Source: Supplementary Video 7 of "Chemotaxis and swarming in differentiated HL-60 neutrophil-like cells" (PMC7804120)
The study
The authors differentiate the human leukaemia line HL-60 into neutrophil-like cells (dHL-60) and compare them with primary human neutrophils, using tapered microfluidic channels and glass patterned with clusters of zymosan particles as targets.

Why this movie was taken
It is part of a test of LTB4 signalling. dHL-60 (DMSO-differentiated, according to the text) were incubated for at least 30 min with the BLT1 and BLT2 receptor antagonists U75302 and LY255283, then loaded at 2.5 million cells/mL. Blue is Hoechst, marking nuclei; zymosan is not separately coloured. Single panel. The caption says one target spot, 140 µm across, is marked by a broken red circle; none is visible in the first and last frames. The printed clock runs from 00:00:00 to 02:55:00 h. The caption states 1 min between frames, but the file holds only about 42 distinct images. Scale bar 50 µm. Red phase names are the authors' annotations. Identification follows file number and caption; similar phase labels are described for the untreated movie, so treatment is not certain.

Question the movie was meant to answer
How do dHL-60 cells distribute and move around zymosan targets over time when LTB4 receptors are blocked?

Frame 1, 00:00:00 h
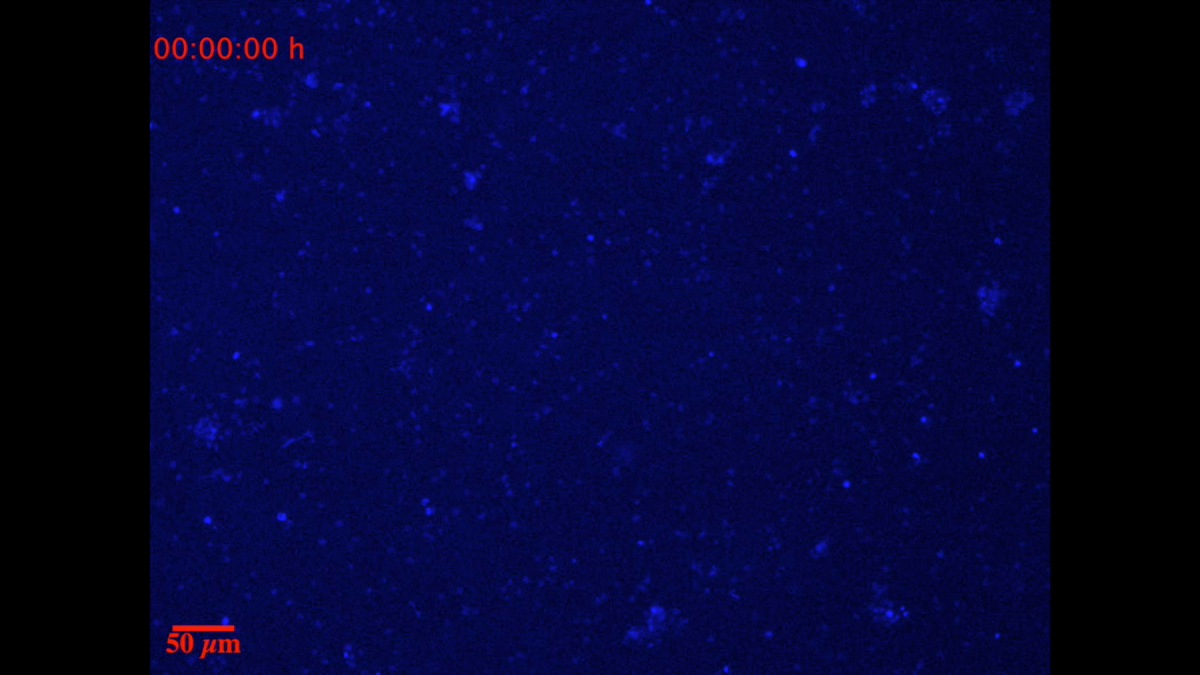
The dHL-60 cells here are leukaemia cells driven toward a neutrophil-like state, newly loaded over patches of zymosan, which are yeast cell-wall particles that stand in for a fungal target. In neutrophils, zymosan engages Dectin-1 and complement receptor 3, triggering phagocytosis and release of LTB4. Neighbours sense LTB4 mainly through the high-affinity receptor BLT1, crawl up the gradient and release more, so a few early contacts can recruit a swarm. In mouse neutrophils, 30 min with U-75302, the BLT1 antagonist named for this experiment, blocked swarming on Candida (PMC9576560). If this is the antagonist-treated sample, as file number and caption suggest, that relay should be weakened while chance contact, direct zymosan recognition and other attractants such as CXCL8 or complement fragments remain available.

At the start the population is dispersed: Hoechst marks mostly single, small nuclei spread across the whole field, many of them very faint, with no dominant accumulation that would reveal a 140 µm target. Several loose groups, roughly 20–30 µm across, already exist. These may be cells clumped in suspension or early gatherings on zymosan; stained or autofluorescent particles could also contribute, since zymosan has no label of its own. A minority of nuclei are much brighter, possibly from condensed chromatin in dying cells, though uneven dye uptake or focus could explain it. One frame cannot show who is migrating.

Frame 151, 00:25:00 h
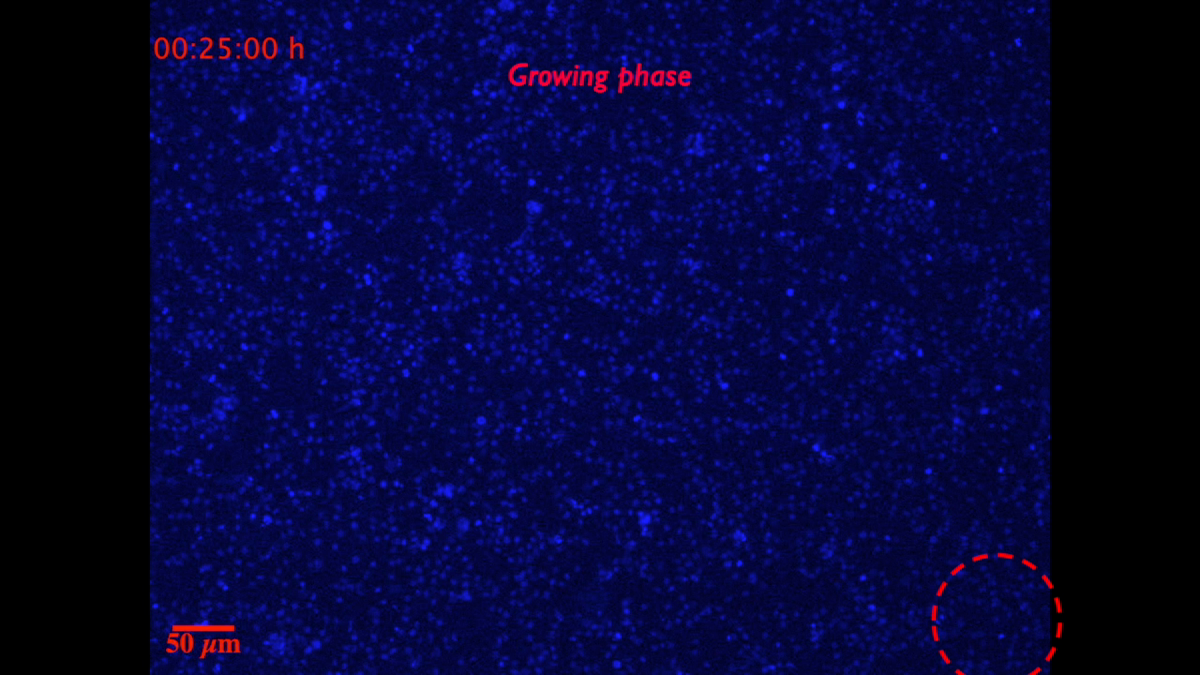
The dHL-60 cells are populating the glass rather than swarming. Hoechst-marked nuclei rise from roughly 1,400 in view at 5 minutes to 2,100 at 15 and 2,300 at 25, across the whole field at once and already slowing. Division cannot explain this, since HL-60 cells take about a day or more to double. Most likely cells are sedimenting from suspension into the focal plane, with continuing Hoechst uptake making more nuclei visible.

The outlined target is sparser than comparable areas from 5 to 20 minutes and reaches about average by 25, so the "Growing phase" label has no matching accumulation there. In the authors' untreated dHL-60 recording, three of four targets are already about 1.7–2.3 times as bright as their surroundings at 25 minutes. Absent recruitment therefore fits BLT1/BLT2 blockade, although a slower landing could add to the delay.

Most of the brighter initial groups stay within about 10 µm of their place at 5 minutes, then fade or loosen over the next 10. They were probably clumps that had come to rest and later broke up, with little sign of growth around them. Lengths rely on the printed bar, by which the ring is 104 µm wide, not 140, so true distances may be a third larger.

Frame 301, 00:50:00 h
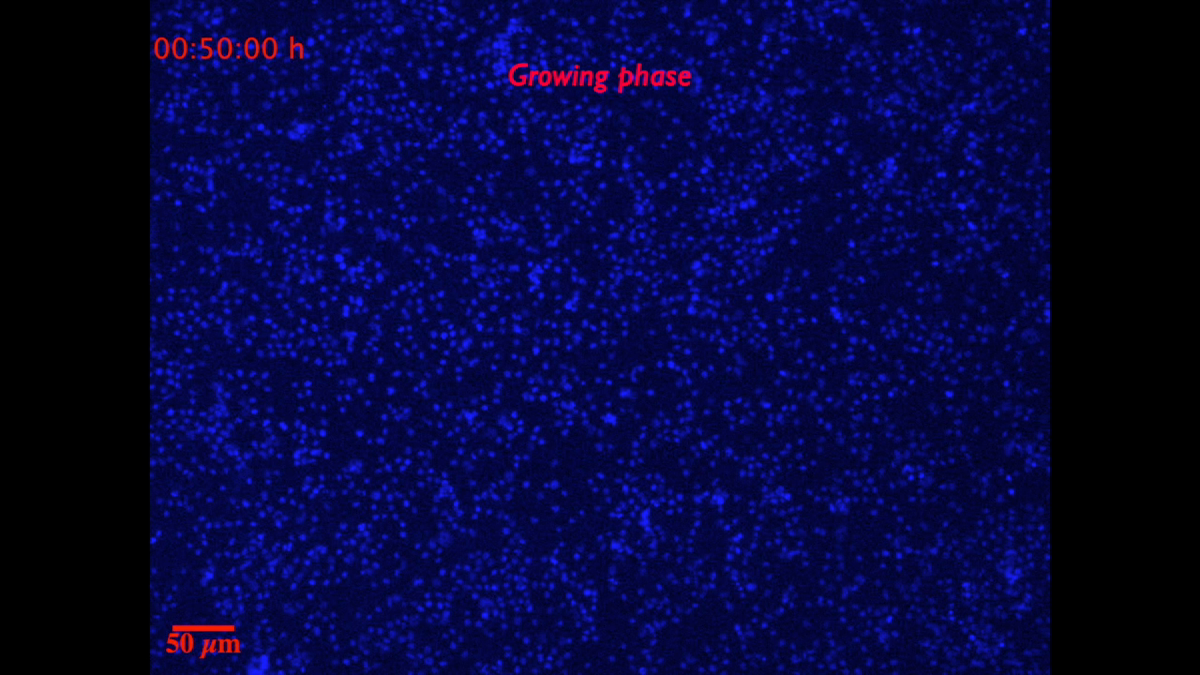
The dHL-60 cells have nearly finished landing and are rearranging on the glass, with a first slight gathering at the target but no dominant swarm. Their Hoechst-marked nuclei keep brightening across the whole field while their number rises only about 5%. That fits cells already in place and still taking up dye, and says little about activation.

The cells now form short chains and loose groups separated by sparse gaps. Most groups change or dissolve within 5–10 minutes, while one at the upper edge has persisted since about 30–35 minutes, perhaps through adhesion or contact with zymosan. Most nuclei change position between images with no displacement common to the field, which favours individual movement over bulk drift, although 5-minute sampling cannot prove crawling.

The previously outlined target changes from no denser than its surroundings at 30–40 minutes to modestly more crowded at 45–50. Small faint spots fill its lower part and a compact group sits near its middle, probably early local capture. In the authors' untreated recording, targets are already about 2.5–3.6 times as bright as their surroundings at 50 minutes, whereas this one only matches them. Late, weak gathering is what a blocked LTB4 relay predicts, though the two recordings are single examples.

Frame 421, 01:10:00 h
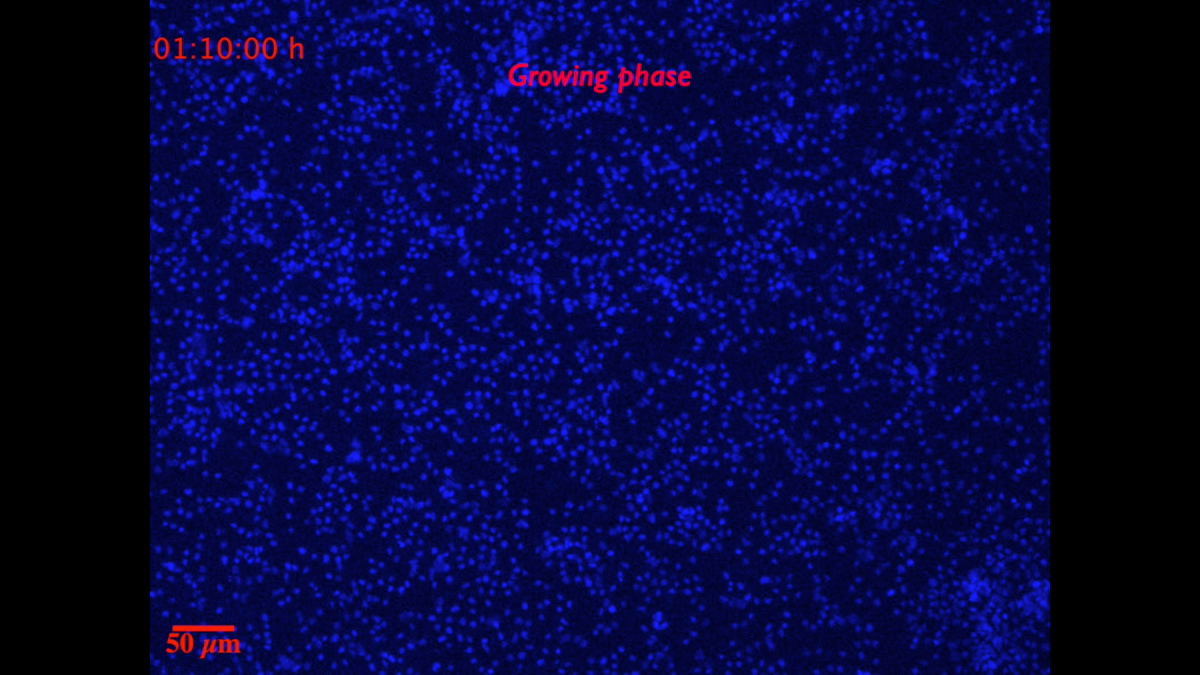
The dHL-60 cells now accumulate distinctly at the target while the rest of the population stays dispersed. The small group inside the target is still compact at 55 minutes. The gathering broadens by 60, and by 70 it is a patch roughly 100 µm across, matching the ring drawn earlier, with several bright foci of crowded Hoechst-marked nuclei. Countable nuclei inside it rise by about a quarter from 50 to 70 minutes, to some 1.4 times the density elsewhere; merged nuclei make this an underestimate. It grows in place while groups elsewhere reshuffle, which favours recruitment and retention on zymosan over drift. Some of its spots are unusually small, so dye-binding particles may add to the signal.

If the antagonists are present, LTB4 reception is not strictly required for clustering: CXCL8, complement fragments or adhesion after chance contact could suffice, or blockade may be incomplete. The gathering is still modest beside the authors' untreated recording, where merged bright nuclei nearly fill most targets by this time.

The upper-edge group also persists but grows little. No field-wide depletion is evident. At 60 minutes a band around the patch holds some 10–15% fewer nuclei than similar areas, which could be local draining or chance, so recruitment is probably local.

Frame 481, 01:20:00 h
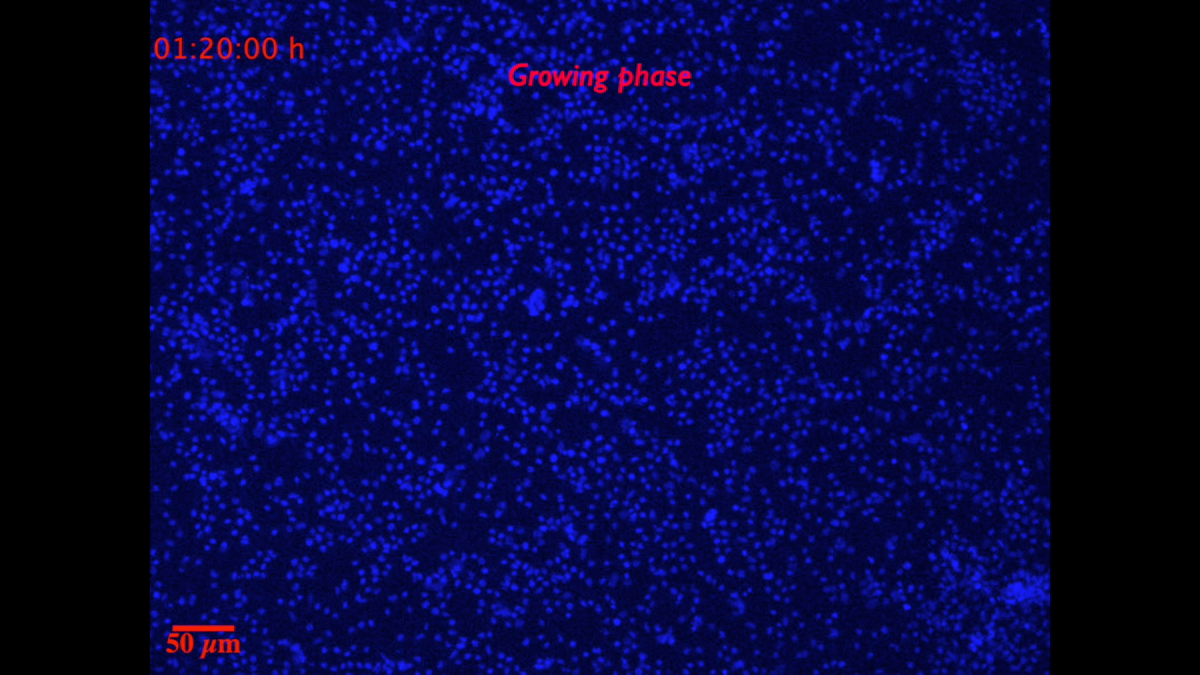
The dHL-60 cells at the corner site appear to be consolidating their cluster rather than enlarging it. At 70 minutes crowded Hoechst-marked nuclei formed several foci; by 75 the focus nearest the edge is compact and bright, and by 80 it dominates, roughly 40 µm long, while the others look looser. Cells probably converged on the strongest local source and are held by adhesion to zymosan and each other, perhaps stacking. The patch runs out of view, so cells entering from outside could contribute, and total recruitment cannot be judged.

Two small groups, one mid-field and one nearer the upper edge, stay almost in place, and the mid-field one tightens to about 20 µm. Anchoring on stray zymosan or simple cell-cell adhesion would explain both. The upper-edge group I called persistent now looks looser and shifted, so it was probably not firmly anchored. Most cells remain dispersed, without a clear depletion zone around the cluster, consistent with short-range signalling but not proof of LTB4 blockade.

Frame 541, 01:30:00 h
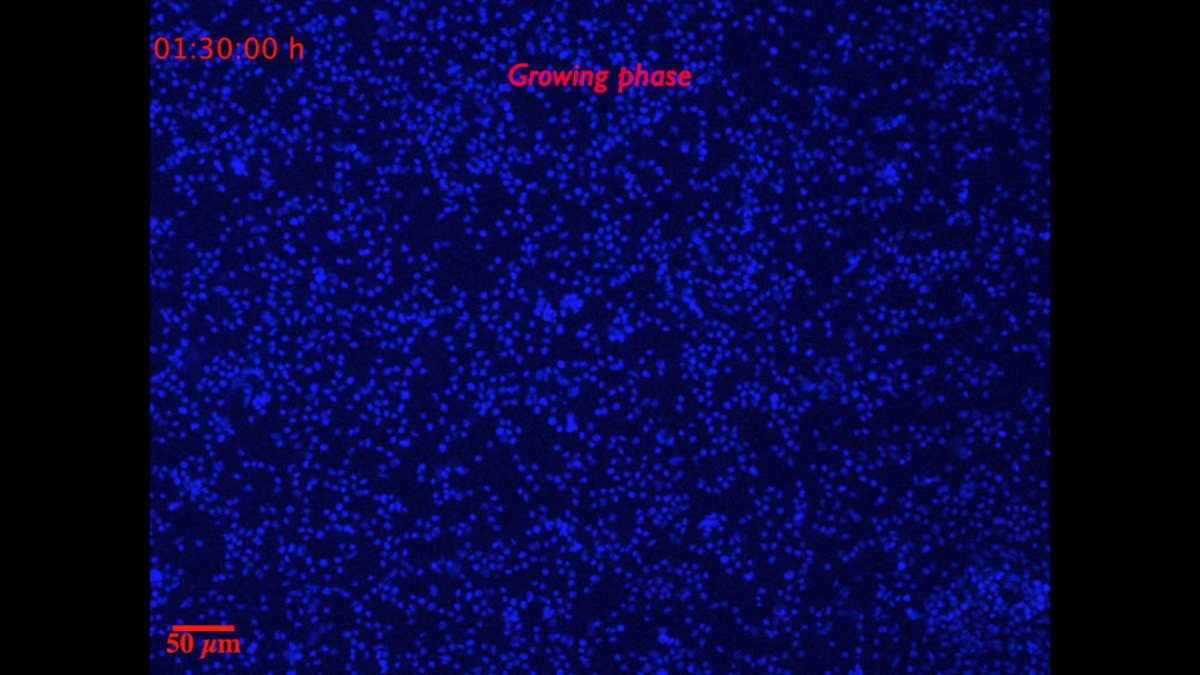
The dHL-60 cells at the corner site are redistributing within their cluster rather than packing further. The focus that dominated at 80 minutes is smaller at 85, and by 90 crowded Hoechst-marked nuclei are spread more evenly across a patch still roughly 100 µm wide. My consolidation reading was premature: that tight packing was transient. Cells are probably still motile there, loosely retained by zymosan or local attractants and exchanging neighbours; a shift in focus, or loss of cells beyond the edge, could also contribute.

The mid-field group stretches at 85 minutes and is two adjacent clumps by 90, so its cells either separated or were joined by newcomers. That argues for weak cell-cell adhesion over firm anchoring. The group near the upper edge and another in the lower half stay nearly in place, perhaps on stray zymosan.

Elsewhere cells reshuffle without depletion. Retention without escalating recruitment would fit a weakened LTB4 relay, but slow dHL-60 chemotaxis would look the same.

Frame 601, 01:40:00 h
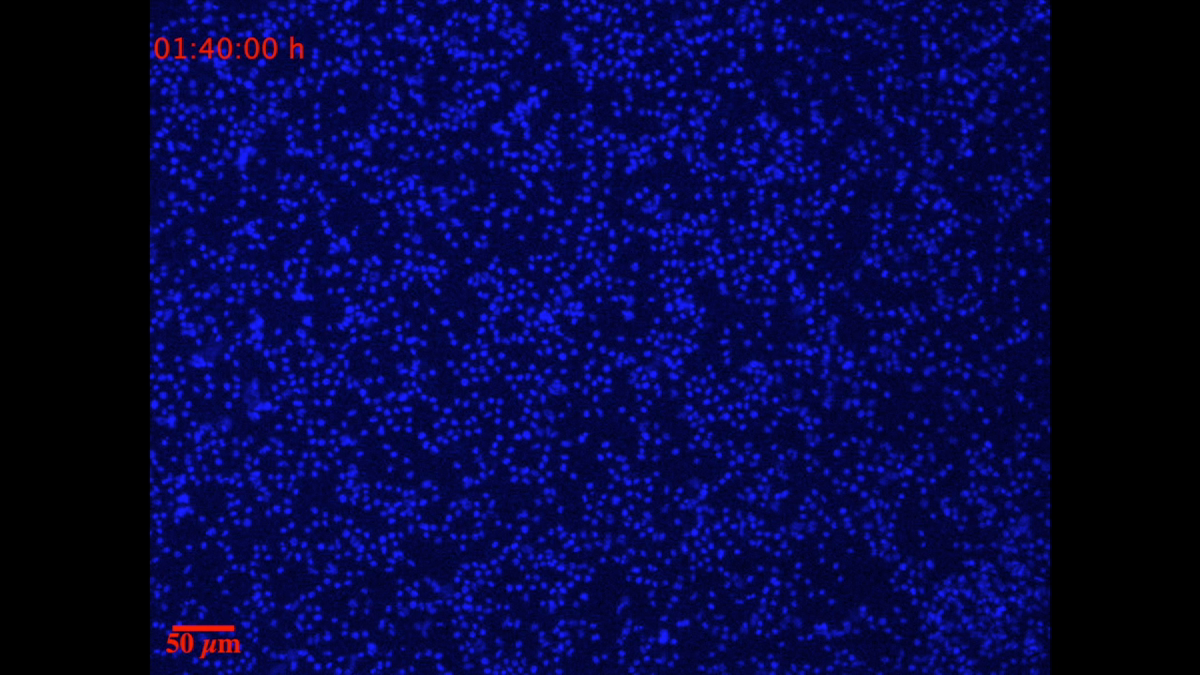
The dHL-60 cells at the corner site are holding their cluster without enlarging it. At 95 minutes their Hoechst-marked nuclei form a rounded, fairly even patch, and by 100 the patch is looser with a less distinct border but still roughly 100 µm across. Arrivals and departures may be near balance, with zymosan contact or a local attractant retaining cells that stay mobile. The authors' "Growing phase" label ends here, which agrees with the plateau, though cells beyond the edge remain uncounted.

The mid-field clumps lie close together at 95 minutes, then loosen by 100 to two small remnants near the same spot. The lower-half group also stays put until 95 and then disperses, so my suggestion that it was anchored on stray zymosan is weakened. Most of these cells probably adhere to one another only briefly. Other loose groups appear elsewhere, and the wider population remains dispersed, without a clear depletion zone.

In the authors' untreated recording, targets at this stage are about 3–4.7 times as bright as their surroundings, against about 1.2–1.4 times here. That contrast supports a limited LTB4 relay, but one recording of each, imaged and stained separately, cannot exclude differences in cell state or chemotaxis.

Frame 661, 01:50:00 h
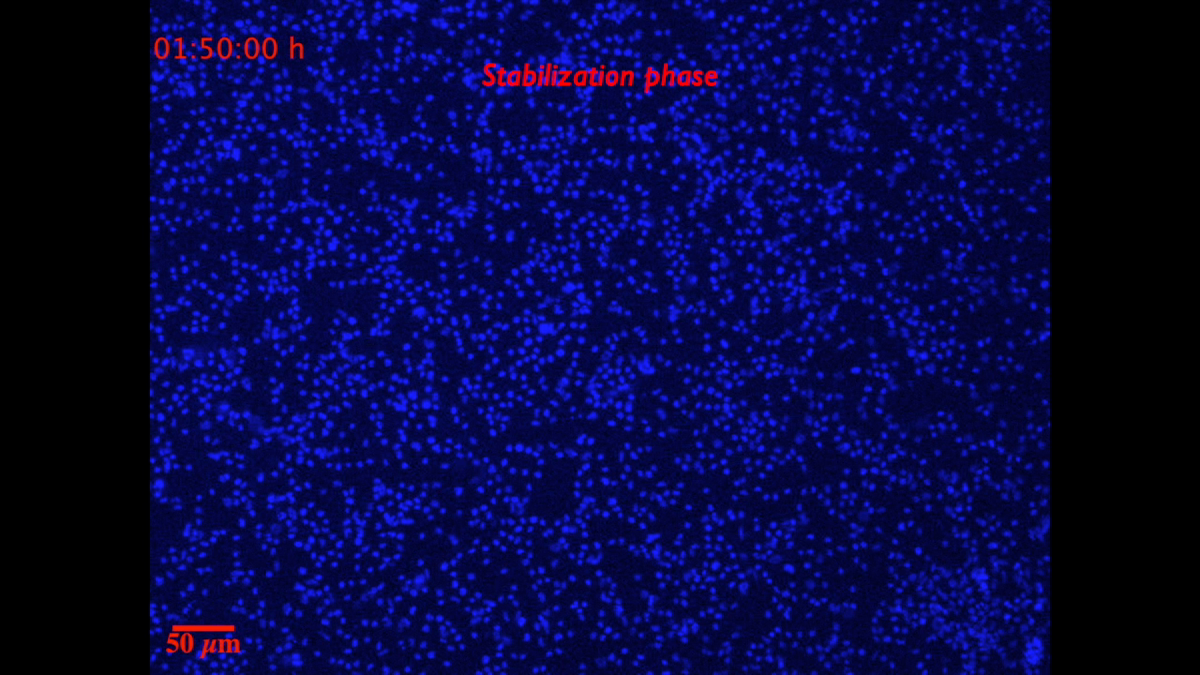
The dHL-60 cells at the corner site are turning over inside a cluster of roughly constant size, which fits the authors' "Stabilization phase" label, on screen from 105 minutes. At 105 minutes Hoechst-marked nuclei crowd into a central focus and a small one near the edge of view. By 110 the central focus has loosened, while the edge focus, about 20 µm across, stays put and brightens. Those cells may be held by zymosan or packed on top of one another; dying cells with condensed chromatin could also brighten it. Stability here probably means balanced gain and loss, not immobility.

Mid-field, two small clumps are distinct at 105 minutes, and one compact group remains near the same spot at 110. Clumps have occupied this site, within about 25 µm, since 75–80 minutes, so something there, perhaps a stray particle or a clump that sheds and regains members, may retain cells repeatedly.

Elsewhere cells still reshuffle without a clear depletion zone, so any recruiting signal seems short-ranged, consistent with LTB4 blockade but not specific to it.

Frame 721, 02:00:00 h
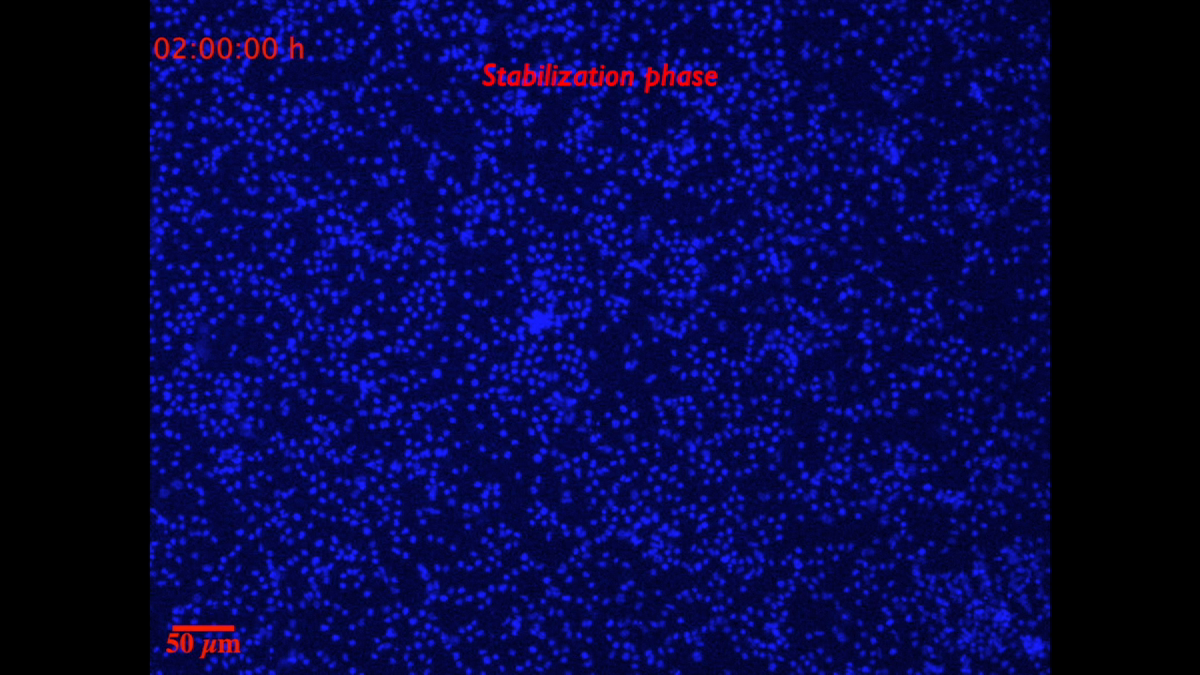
The dHL-60 cells are now building a second, smaller accumulation mid-field while the corner cluster holds. A tight knot of Hoechst-marked nuclei stays in place at 110 and 115 minutes, then widens by 120 into a merged bright mass about 25 µm across, with individual nuclei hard to resolve. Growth around a fixed point supports local retention, probably on a stray zymosan particle or an adherent clump, with newcomers piling on. Dying cells with condensed chromatin could add brightness. A looser group about 70 µm away shrinks at 115 and has mostly dispersed by 120; its cells may have joined the knot, but the 5-minute sampling cannot trace them.

The corner patch stays loose and about 100 µm wide, its edge focus still present, which supports turnover at constant size. A sparse area now lies beside the mid-field knot, but similar gaps come and go elsewhere, so it is not evidence of depletion by recruitment. Small-scale capture without field-wide convergence remains compatible with a blocked LTB4 relay.

